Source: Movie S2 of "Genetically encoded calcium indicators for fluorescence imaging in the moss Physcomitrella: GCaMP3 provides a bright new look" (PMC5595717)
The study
The authors made stable transgenic lines of Physcomitrella patens expressing fluorescent calcium sensors (YC3.6 or GCaMP3) and tested how the sensors perform under conditions known to change calcium, such as salt and touch.

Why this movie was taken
It is the salt test of the GCaMP3 line. Protonemal cells from a small colony, on a coverslip with a media reservoir, express GCaMP3 (green, brighter when calcium rises) and a red fluorescent protein, RFP (magenta), as an internal reference that is not a calcium sensor. During the recording a mock control (medium without NaCl) is added first, and later 100 mM NaCl; the salt is not removed or diluted. The times of the additions are not given in the text. Layout: GCaMP3 top left, RFP bottom left, larger merge of both at right. Spinning disc confocal; probably average projections of z-stacks (stated only for the YC3.6 images). Clock in min:s, 00:00 to 50:42. Scale bars 100 µm, one for the small panels and one for the merge.

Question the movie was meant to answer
Does the GCaMP3 or RFP signal change after the mock or salt addition, and if so when, where and for how long?

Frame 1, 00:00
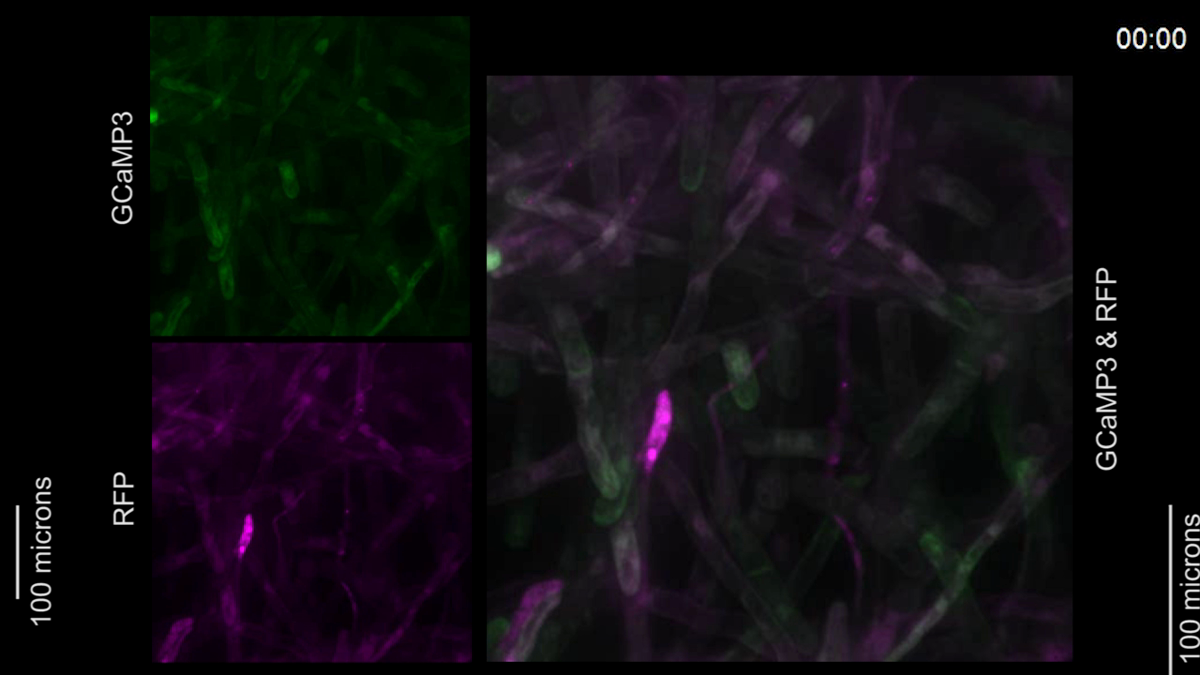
The moss colony is at rest: its protonemata, branching filaments one cell wide that extend by tip growth, hold cytosolic calcium low. In plant cells generally, free cytosolic calcium sits near 100 nM because pumps and exchangers export it to the wall space, vacuole and ER. Opening channels lets it flood back down that gradient, and the pumps then clear it; in Physcomitrella, the vacuolar Ca²⁺-ATPase PCA1 is known to help end salt-induced transients. GCaMP3 brightens when calcium-bound calmodulin changes the shape of its GFP barrel, while RFP should not respond to calcium.

Adding medium alone tests the cells' response to touch and flow; 100 mM NaCl adds osmotic stress and sodium, and because it stays, a signal that fades would point to the cells' own recovery or adaptation.

GCaMP3 is now dim across most filaments, consistent with resting calcium. A few round-ended cells and one spot at the colony's left edge are brighter, but a single frame cannot separate higher calcium from more sensor or thicker cytoplasm. One short, shrunken-looking cell is intense in RFP with little GCaMP3; it is possibly damaged or dying and autofluorescent, so it makes a poor reference. The intact neighbours provide the baseline.

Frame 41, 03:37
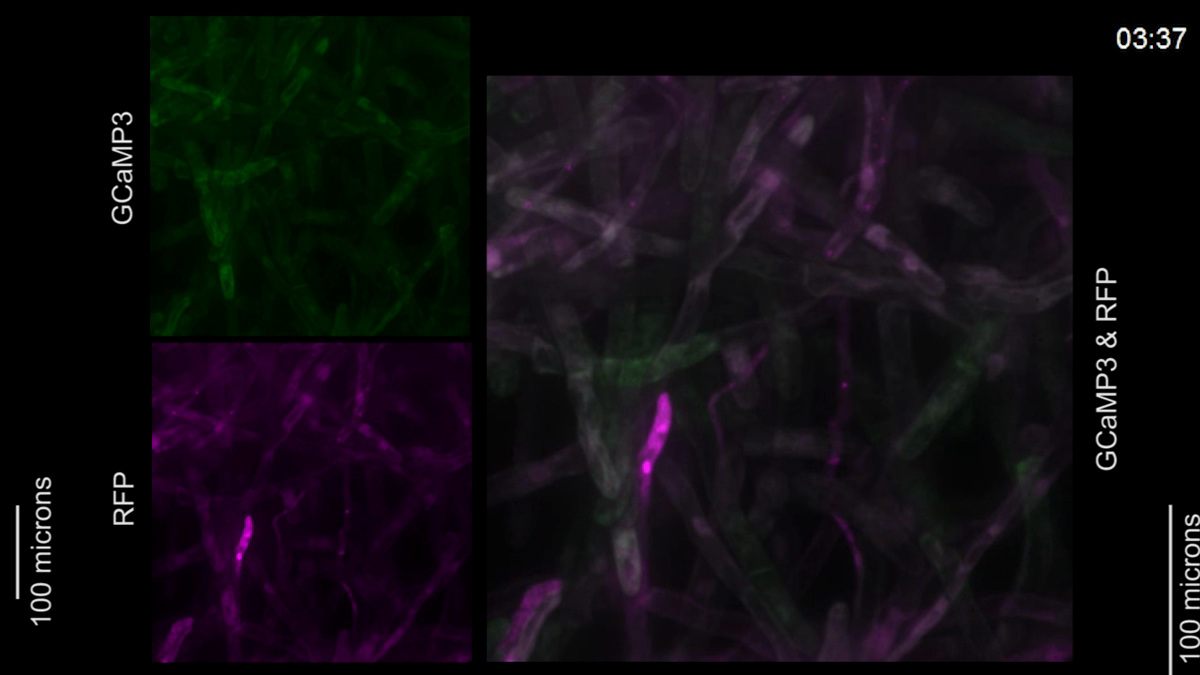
Individual cells are raising and lowering calcium on their own schedules, from a start that is busier than what follows. Over the first minute several separate places lose GCaMP3 signal: the bright round-ended cell near the centre, the left-edge spot and part of the lower-right filament. The field's mean GCaMP3 falls about 6% by 01:21. This shared decline may be the tail of a response to handling or to the first blue excitation light, which can trigger calcium responses in moss protonemata under some conditions (PMC12944216).

After that, events come singly. A short cell at the lower right peaks at 00:54 and dims, a cell tip on the left flares around 02:15, and by 03:37 a filament crossing above the RFP-intense cell has lit up along much of its length. RFP in these places stays nearly steady, which argues against movement or focus as the main cause. These are probably spontaneous transients: channels open briefly, then pumps clear the calcium. Calcium oscillations are known in moss tip cells. No synchronous rise marks an addition.

This revises the first note: at least some cells bright at 00:00 were in transients, not simply richer in sensor, so the baseline is active.

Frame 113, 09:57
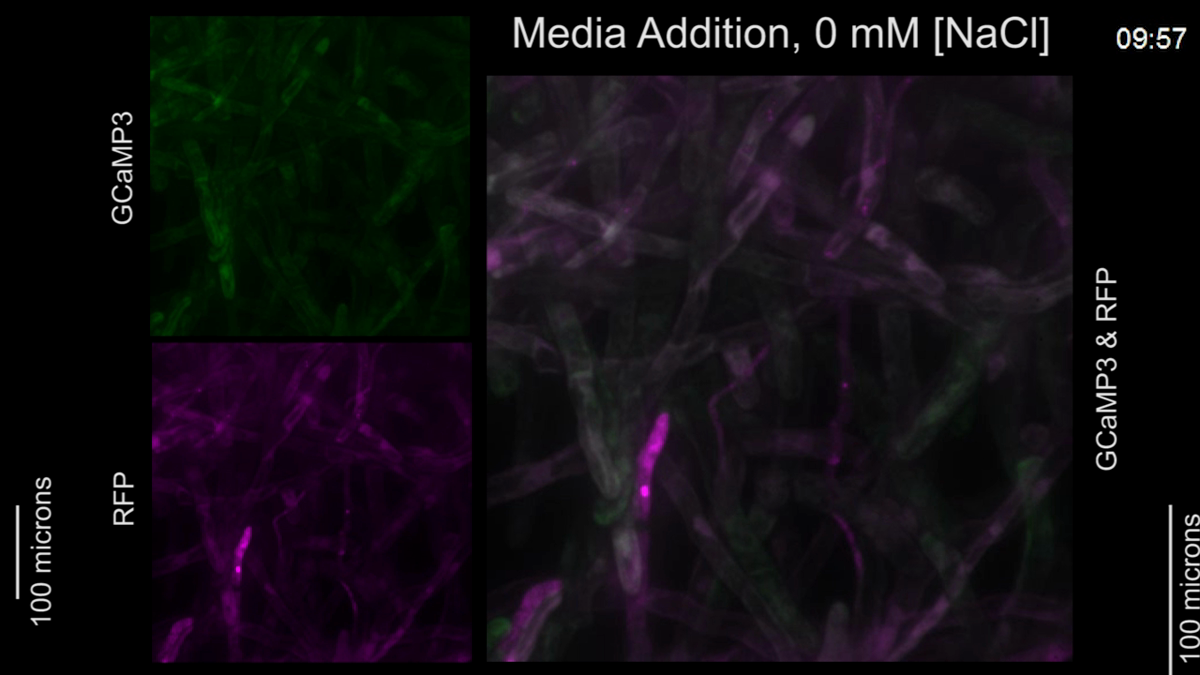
The colony takes the medium addition, labelled from 06:20, without a collective calcium rise, so touch, flow and dilution alone do not visibly trigger one here. The filaments also barely shift. Local transients continue on both sides of the label. The crossing filament returns to baseline, while one segment of the lower-right filament peaks at 05:26, up to a sharp end that is probably a cross wall. By 06:20 to 06:47 that segment is fading and the next one is lit, first beside the shared wall and then farther along, with little RFP change. This order fits a relay from cell to cell that began before the medium came, though staggered local firing remains possible.

The left-edge spot flares strongly at 08:36, to more than twice its resting level, after an earlier flare near 04:32. It was also bright at 00:00, so it fires about every four minutes and clears within about a minute. A response shorter than the 27 s between images could have been missed.

The RFP-intense body slides roughly 13 to 20 µm lengthwise, mostly before the addition, while its neighbours stay put. It is possibly a retracted protoplast moving inside its wall, though passive displacement is equally possible.

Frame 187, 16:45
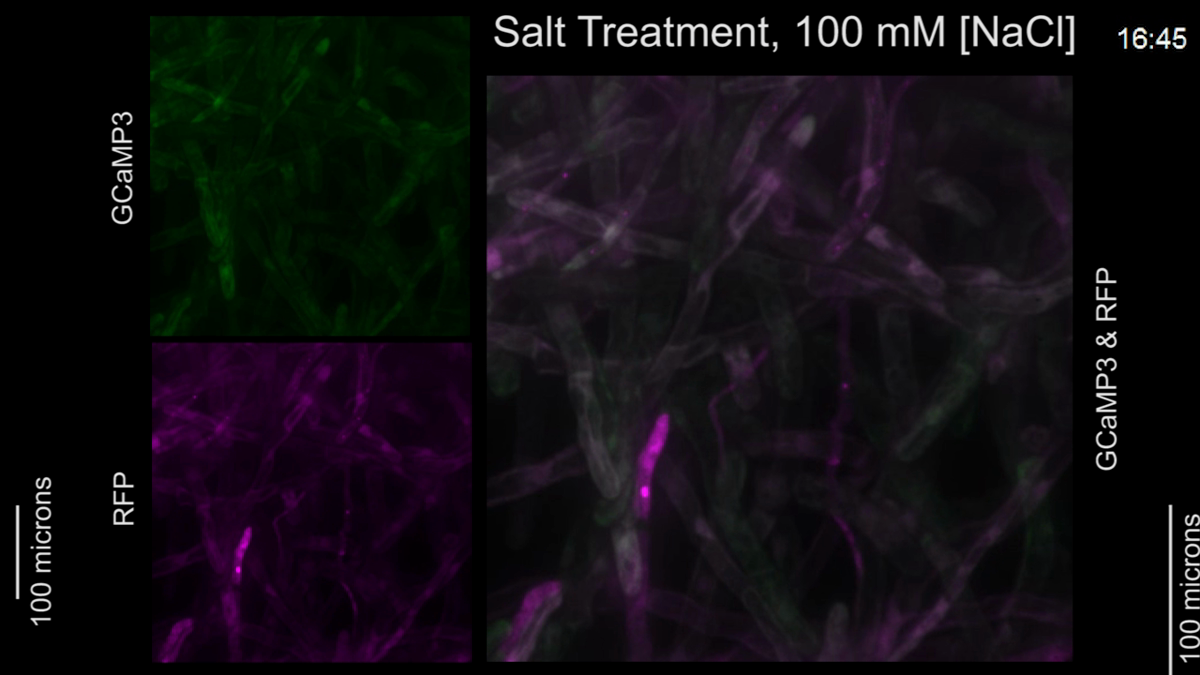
The colony shows no collective calcium rise at 16:45, which is the first image carrying the salt label. GCaMP3 is near its earlier level across the filaments, and RFP is steady in brightness and position. Protonemata given 0.1 to 0.3 M NaCl elsewhere took about a minute to reach their calcium peak (PMC12030502), so silence at this moment does not mean that the cells fail to respond; the salt may also still be on its way through the reservoir. The cells show no obvious plasmolysis.

Before the label, the lower-right cells make another set of local transients. A short cell brightens by 12:13. The filament that crosses it follows: its first segment peaks at 13:08 and the next segment at 14:02, and both have mostly faded by 14:56. The filament's two segments fired in the same order at 05:26 and 06:47, so this is a repeat after nearly eight minutes. Two repeats in one order make a relay between the segments, or a fixed lag between two cycling cells, more likely than chance. No addition falls at either start, so the cycle is probably spontaneous, and it argues against lasting quieting by the medium.

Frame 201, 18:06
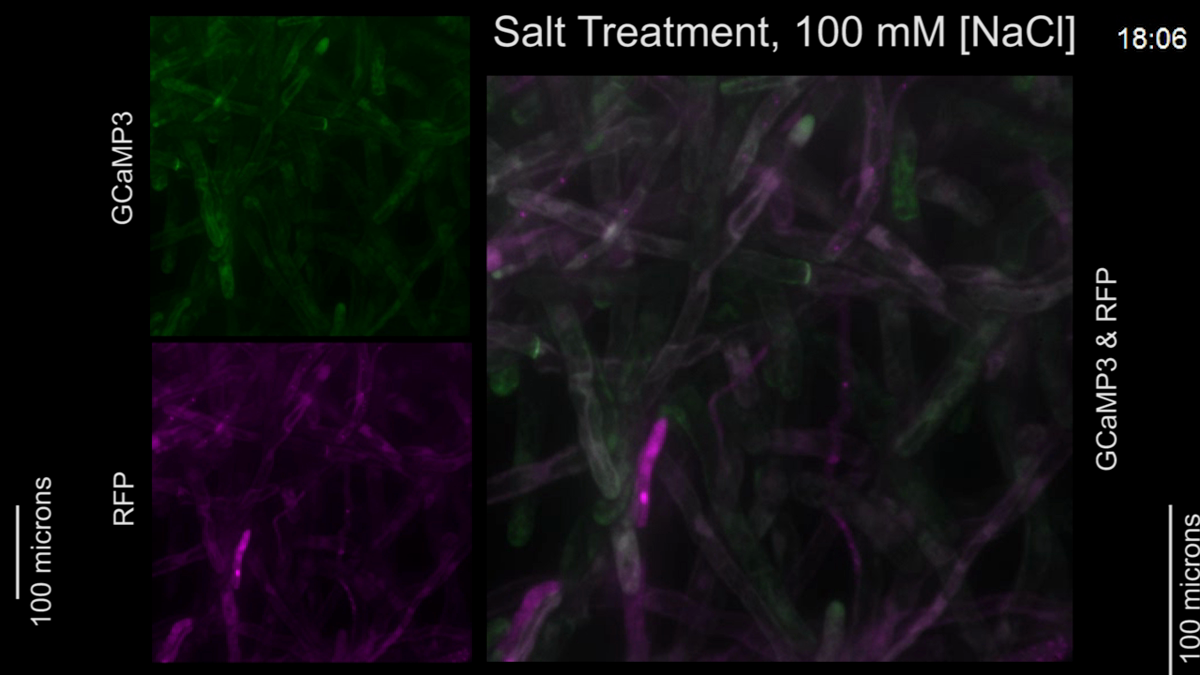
The colony now begins what is probably its calcium response to salt, about a minute after the label. After little change at 17:12, GCaMP3 brightens weakly in a round-ended cell beside the RFP-intense one by 17:39. By 18:06 several well-separated cells have brightened together, including one at the upper right, round ends along the left edge and the round-ended cell near the top centre. Earlier transients mostly involved one or two places at a time; this many at once suggests a shared trigger.

Between 17:39 and 18:06 many filaments also shift, by up to about 2 µm at the lower right, although they did not move when medium was added. Falling turgor as NaCl draws water out would do this, so the salt has probably just reached these cells, though flow could contribute. The local GCaMP3 rises are far too strong for so small a shift, and RFP brightness stays nearly steady.

The rise is uneven. In the horizontal filament and in one at the left edge it is sharpest in a thin band at a probable cross wall; the first band nearly triples while the cell on either side gains much less. Calcium may enter or be released there first. Osmotic and sodium effects cannot be separated here.

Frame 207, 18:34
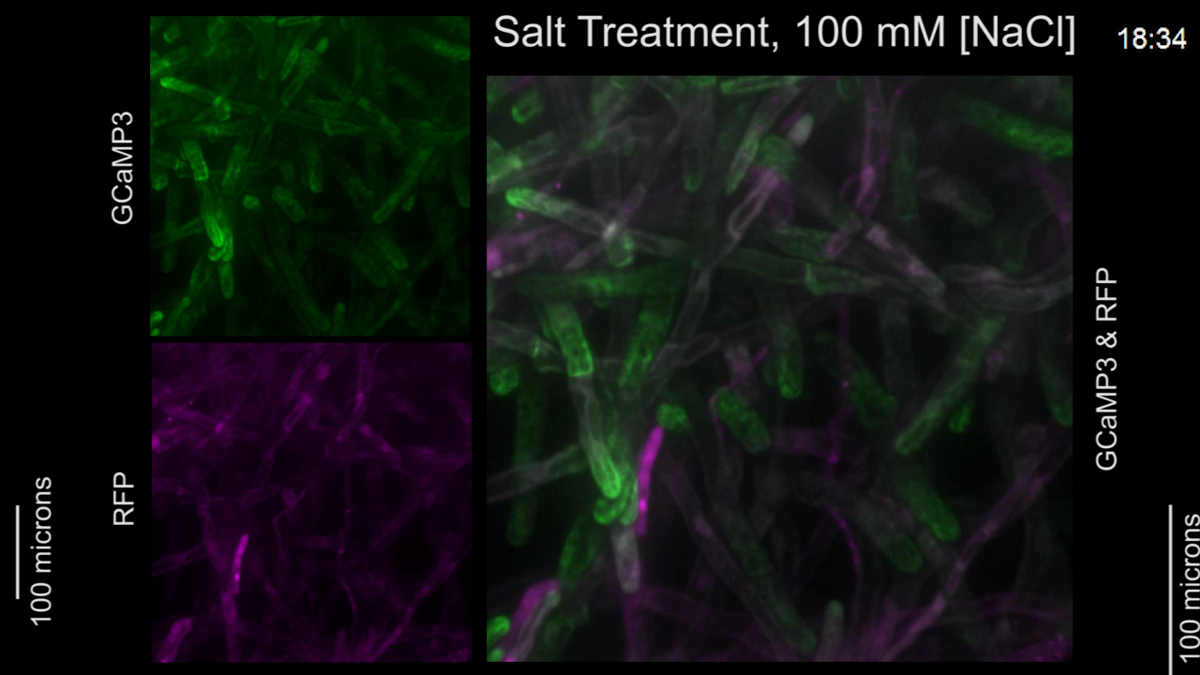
The colony is now in a widespread calcium response, much stronger than the scattered start at 18:06. Within 28 seconds the share of the field clearly above its pre-salt GCaMP3 level grows from about 9% to 53%, while RFP brightness barely changes, which strengthens the case that salt is the shared trigger. The filaments have shifted slightly further, to almost 3 µm at the lower right, as expected if turgor keeps falling.

The cells do not respond in unison. The upper-right cell, an early responder, is already dimmer, and the top-centre round-ended cell has stopped rising, so calcium is probably being cleared in some cells as others rise. On the left, one cell is lit up to its flat end, probably a cross wall, while the adjoining segment stays dim and its rounded far end is bright. Each cell therefore seems to set its own timing, although plasmodesmata could still pass a signal between them. Several round ends are brightest toward the tip, suggesting local entry or release, though dense tip cytoplasm could contribute.

The cross-wall band of the horizontal filament stays bright while the segment beyond it fills to about twice its earlier level. The wall region thus led the segment. In other plants, osmotic or sodium stress opens calcium channels; which ones act here is unknown.

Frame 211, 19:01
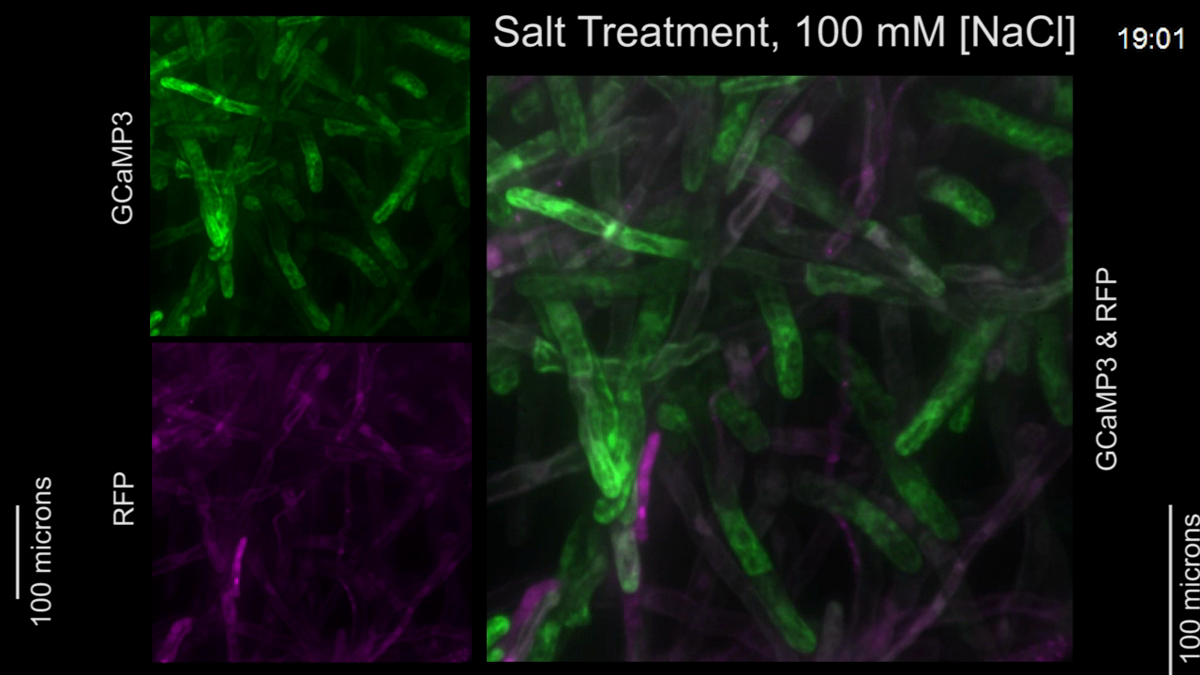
The salt response is still spreading, with calcium rising along individual cells and into neighbouring segments, and nearly three quarters of the field is now raised. In the upper-left filament, GCaMP3 was high only near the rounded tip at 18:34. By 19:01 the whole cell is bright, as is the segment past the node that is probably its cross wall. If this is one travelling front, it moved roughly 80 µm in 27 s, about 3 µm/s. That suits regenerative release, with calcium triggering more release nearby, or a relayed signal through plasmodesmata, though local rises with staggered timing would look the same. A tip-bright cell near the centre also brightens farther back, so dense tip cytoplasm alone does not explain the earlier gradients.

The left-hand flat-ended cell dims while its neighbour brightens, so the neighbour I called dim was mostly late. Round ends beside the RFP-intense cell hold their level, while cells at the upper right and lower centre are rising. Recovery and recruitment thus overlap with salt still present.

The RFP-intense body has slid about 11 µm along its filament, narrowed and dimmed since 17:39. Osmotic shrinkage of a retracted protoplast would fit, while RFP elsewhere keeps its brightness.

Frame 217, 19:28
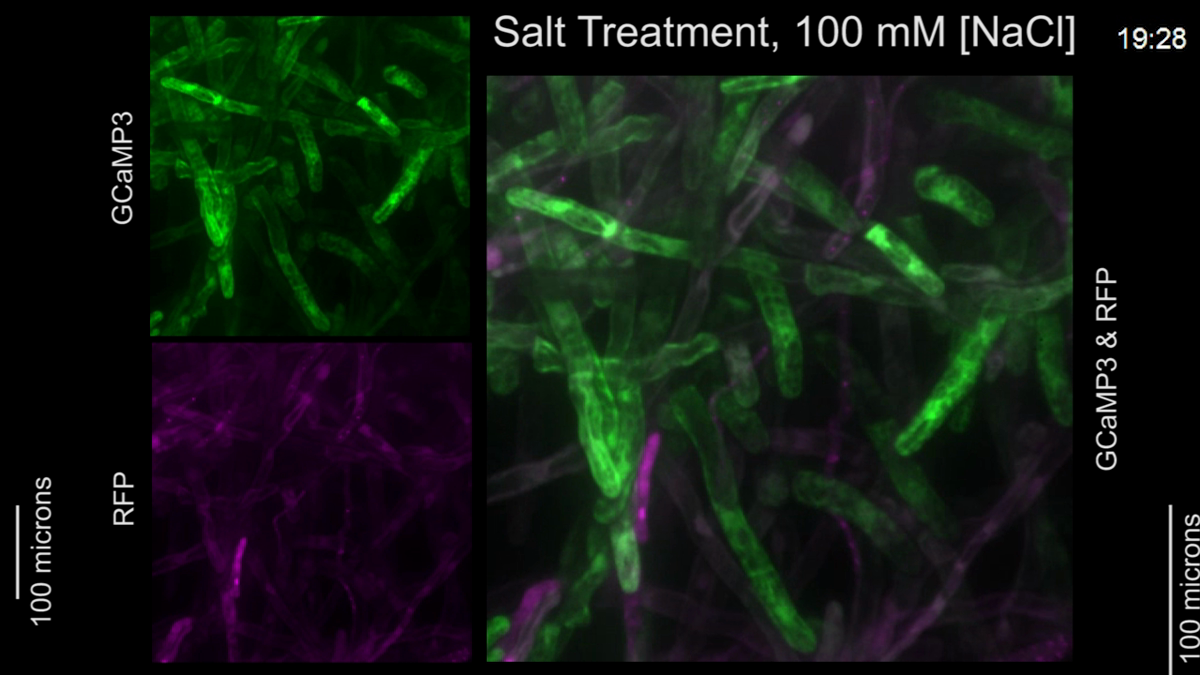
The colony's salt response is at its widest so far but has almost stopped growing: about 76% of the field is raised, against 73% at 19:01, and mean GCaMP3 is roughly twice its pre-salt level. It now works as a relay, with some cells and segments joining late while early ones clear their calcium. The short blunt cell at the upper right, only modestly raised at 19:01, fills with signal within 27 s. It is brightest at its blunt rear end, probably beside a cross wall, so tip-first initiation does not appear universal.

In the lower-centre filament, calcium rose first in the half of the cell next to a straight edge and now reaches the dimmer half farther back, while the long diagonal cell at the right becomes bright well behind its tip. In a curved cell at the lower right, the signal fades near one rounded end and rises toward the other. Such a shift suits a travelling wave with pumps restoring low calcium behind it, better than one uniform rise, though separate local rises remain possible.

The upper-right edge cell dims. RFP brightness barely changes, so the fading is probably calcium clearance with salt still present, not loss of sensor or focus.

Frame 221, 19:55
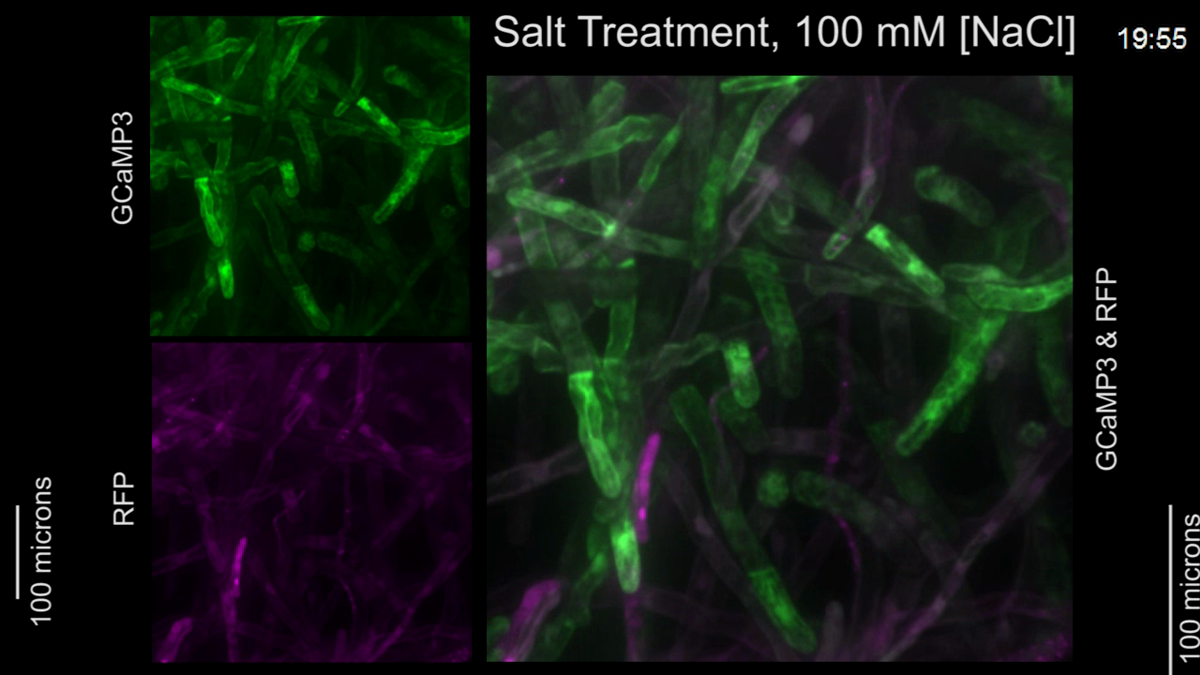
The colony continues its staggered salt response, with new cells raising calcium as many earlier responders clear theirs; mean GCaMP3 now falls slightly, so clearance is beginning to outrun recruitment. The short round-ended cell near the centre, at about twice its resting signal at 19:28, doubles again within 27 s, most strongly toward its blunt rear end. Like the upper-right short cell, it suggests entry or release can be strongest near a probable cross wall. Cells at the right edge and near the top also brighten, while the upper-left filament and the central tip cell dim.

In the lower-centre filament, the cell farther back dims while the end segment stays bright beyond a sharp straight edge, probably a cross wall. Even if plasmodesmata pass a signal, each cell seems to set its own clearance.

The round end below the left bundle was only slightly raised at 19:01 and is now about three times its pre-salt brightness. It is a late responder still on its first rise, next to round ends that peaked almost a minute and a half earlier. RFP brightness barely changes, so calcium dynamics remain the best explanation.

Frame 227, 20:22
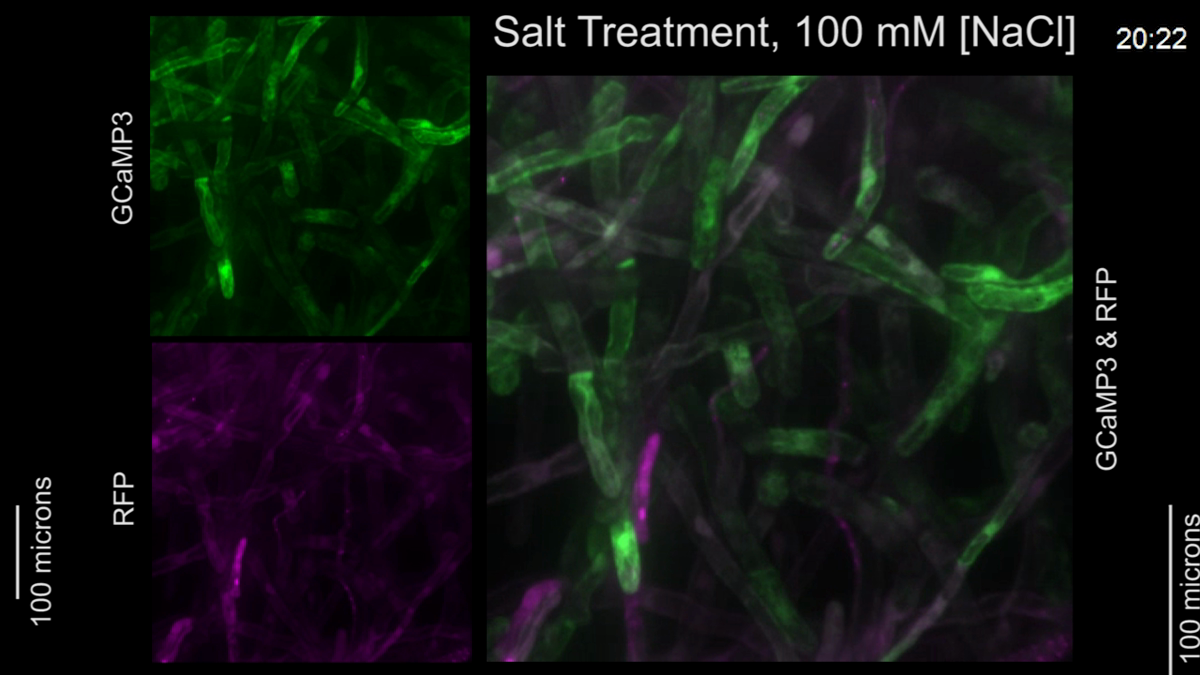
The colony's response now reaches cells that had stayed quiet while many earlier responders clear their calcium. Within 27 s, GCaMP3 rises along a thin, previously RFP-dominated filament near the top and in its short rounded end segment, in a horizontal cell right of the RFP-intense one, and in part of the long thin filament at the lower right. The two thin filaments are brightest in mid-cell patches, perhaps cytoplasm around the nucleus, so not every rise is strongest at a tip or cross wall.

Both short cells that had lit up from the rear, the central and upper-right ones, fade sharply, as do both lower-centre segments, with little RFP change. Their transients therefore decay within tens of seconds, probably through pumping, despite the salt. The short cells' last signal stays at the blunt rear, where the upper-right cell also has RFP. Thicker cytoplasm there may thus explain some of the rear brightness I attributed to local calcium entry. The round end below the left bundle stays bright, so clearance rates differ.

